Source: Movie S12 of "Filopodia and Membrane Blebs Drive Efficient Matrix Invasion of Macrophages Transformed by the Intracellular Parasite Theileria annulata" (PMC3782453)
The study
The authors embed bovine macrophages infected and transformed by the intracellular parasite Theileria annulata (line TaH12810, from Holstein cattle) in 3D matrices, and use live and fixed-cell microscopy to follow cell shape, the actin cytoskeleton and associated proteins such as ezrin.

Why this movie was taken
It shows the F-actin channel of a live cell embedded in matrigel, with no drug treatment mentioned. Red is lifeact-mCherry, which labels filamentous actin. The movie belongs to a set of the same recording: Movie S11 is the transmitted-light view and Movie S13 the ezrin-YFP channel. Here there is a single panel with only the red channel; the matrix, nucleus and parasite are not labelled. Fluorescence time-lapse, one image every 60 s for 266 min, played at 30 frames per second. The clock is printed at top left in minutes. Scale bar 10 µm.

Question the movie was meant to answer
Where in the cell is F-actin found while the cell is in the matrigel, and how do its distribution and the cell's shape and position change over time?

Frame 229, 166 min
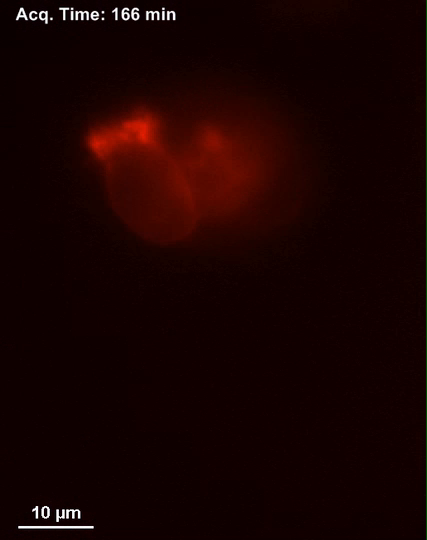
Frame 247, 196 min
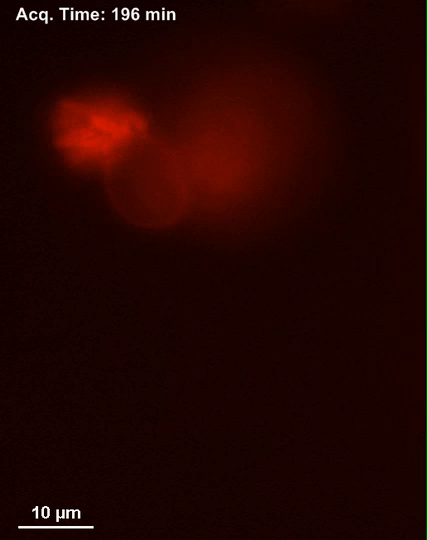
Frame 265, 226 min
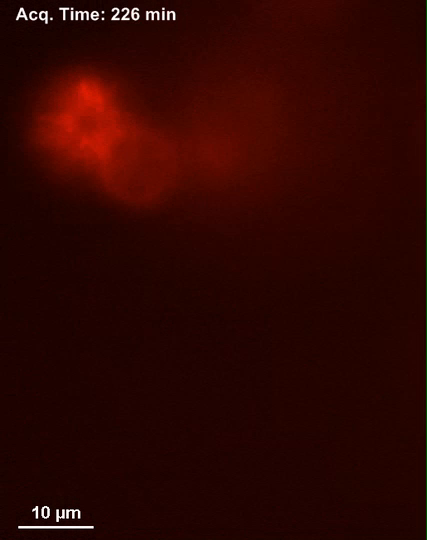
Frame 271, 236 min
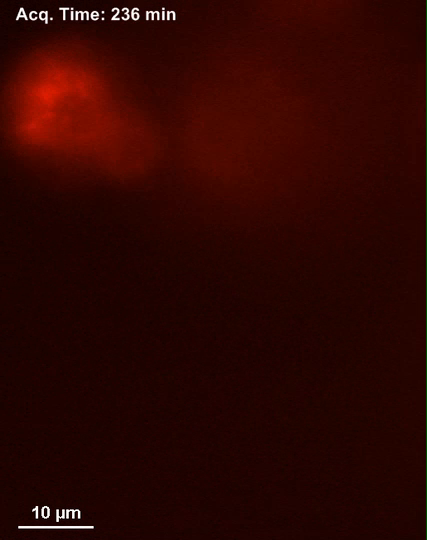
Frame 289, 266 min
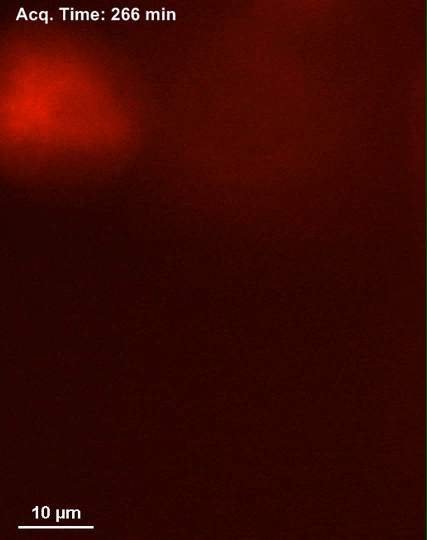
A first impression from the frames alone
The cell empties its rear through a neck that stays put in the matrix. Seen: from 196 to 236 min the smooth rear moves toward the neck and shrinks while the front compartment enlarges, yet the neck shifts only about 1-2 µm according to the notes. It lies within about 3 µm of the mother's neck. The partner moves the opposite way, so shared drift is an unlikely cause. Established: cells squeezing through confining pores and cells with stationary contractile rings can both look like this. Inference: the mother may already have been stalled at a matrix opening, and division, by halving cell volume, may have let the daughter pass where the mother did not during 51 min. That last link is speculative.

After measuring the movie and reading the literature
Daughter cell squeezes forward through a fixed waist
After dividing inside a gel, one daughter of a parasite-infected macrophage moves forward by pouring its rear through a waist that hardly moves sideways, which is the stepwise squeezing the paper already describes and which cells seen without a division do in its other movies.

Not testable here: whether the waist is a matrix pore or a cell-made ring, and whether division mattered. Matrix and myosin are unlabelled, there is no z-stack, and there is one division.

What is seen, in one daughter cell: after the infected macrophage divides, the daughter in focus builds a new actin-rich cap and leaves its cavity. Between 196 and 236 min its smooth rear shrinks from 5.86 to 4.00 µm radius and the rear tip advances 7.5 µm. The waist moves about 1 µm (lips read by eye). An actin/ezrin boundary agrees to within about 0.5 µm scatter up to 226 min, then fails as the front defocuses. A crease in the matrix moves less than 0.1 µm, by a method that recovers imposed shifts, so drift is not the cause. Phase contrast shows the front swelling as the rear drains. Limits: at 166 min the cap base is still broad and about 3.3 µm from the later neck; only in-plane stability is shown; this stretch is sampled every 5 min.

The behaviour is ordinary for these cells. In 3 of 3 other cells opened, none seen to divide, the rear drains through a waist. It holds within about 1 µm in S14 and about 1.7 µm over 96 min in S7. In S6 it moves about 2.3 µm, and late in S7 about 2.9 µm, so it is not rigidly fixed. The paper calls this saltatory migration: pores narrower than the cell, an hourglass shape, F-actin and ERM proteins at the neck, contraction at the rear. Fig 5A shows it and Fig 5F draws it. Only the position-time measurement is absent.

The proposed link to division is weak. The mother sat for about an hour with her cap ahead of a broad neck, and the daughter's rear is smaller. But the mother rounded up and withdrew her cap for mitosis, so her attempt was cut short; S7 takes longer than that to pass. The daughter's neck lies 2.6-4 µm from the mother's and need not be the same opening. One large, apparently undivided cell in S6 passes in minutes. S7 and S14 do not decide the matter, being nearer daughter size. Slower confined migration in S/G2 is published for HT1080 cells (PMC6627020), so a cell-cycle effect is plausible but not new in kind. I judge the ordinary reading about 90% likely and division-assisted release about 8%.

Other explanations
1. Division freed a stalled mother by reducing cell size (first reader's link), about 8% as main cause; 1 event. For: rear radius 7.65 µm in the mother (frame 157) versus 5.86 µm in the daughter (frame 247); the ezrin-poor zone, inferred to be the nucleus, lies against the mother's neck; the S7 and S14 cells that pass are nearer daughter size, so they do not refute a size limit. Against: the mother lost her cap as she rounded for mitosis (frames 166-199), so she was interrupted, not shown unable to pass; S7 needs over 100 min, longer than the mother's 51-56 min watch; the daughter's neck is 2.6-4 µm away; 1 large, apparently undivided cell (S6, rear lobe about 13.6x11.7 µm plus a similar front) passes within minutes.

2. Mother paused because she was in G2/prophase, about 40% as the reason for her stall; the rest is ordinary slow passage or size. For: rounding follows directly; S/G2 HT1080 cells slow in confinement. Against: no cell-cycle marker, one cell.

3. Cell-made contractile ring with no matrix opening, about 10%. For: F-actin and ERM rings at necks (Fig 2C, 3A); waist movement in S6. Against: in this cell the neck is nearly fixed relative to the matrix; cavities joined by narrow pores remain in the gel (Fig 2A, S1).

4. Stage or focus drift, under 3%. Lateral drift excluded; focus change affects late frames.

5. Cytokinesis bridge as the neck, under 2%. The waist lies away from the sister.

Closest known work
Nearest: PMC3782453 (source, opened): same cells, same waist, same rear emptying, with model. Left over: a plot of neck position (confirmatory) and the unmentioned division (1 event).
PMC6627020 (opened in passages): HT1080-Fucci cells in confining collagen; nuclear area grows from G1 to S/G2 and S/G2 migration speed in confinement drops 42%. Same idea that cell-cycle stage and nuclear size affect passage; differs in cell type and matrix; the passages read do not follow a mother and daughter at one opening, and mitotic cells were excluded from at least one analysis.
PMC2987823 (opened in passages): ROCK-dependent blebbing and forward movement of Theileria-infected H7 macrophages in collagen and matrigel; no neck analysis in the passages read.
PMC11338266, PMC6015082 (abstract openings only): nuclear size or stiffness limits passage through pores.
PMC4872764, PMC3382600 (abstract openings only): confinement and division; not passage after division.

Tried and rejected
First drift test by phase correlation failed its own imposed-shift control and was replaced by template matching that passed. Ratio-based neck finder rejected after frame 265, where it jumps up to about 6 µm following the defocused front. Front area was not segmented (leaves the crop, blurs). The sister's opposite motion was not measured; matrix registration served as the drift control. Using S7 and S14 to refute the size argument was rejected, since those cells are nearer daughter size; S6 is the better, imperfect counterexample. S6, S7 and S14 necks were hand-read without drift registration.

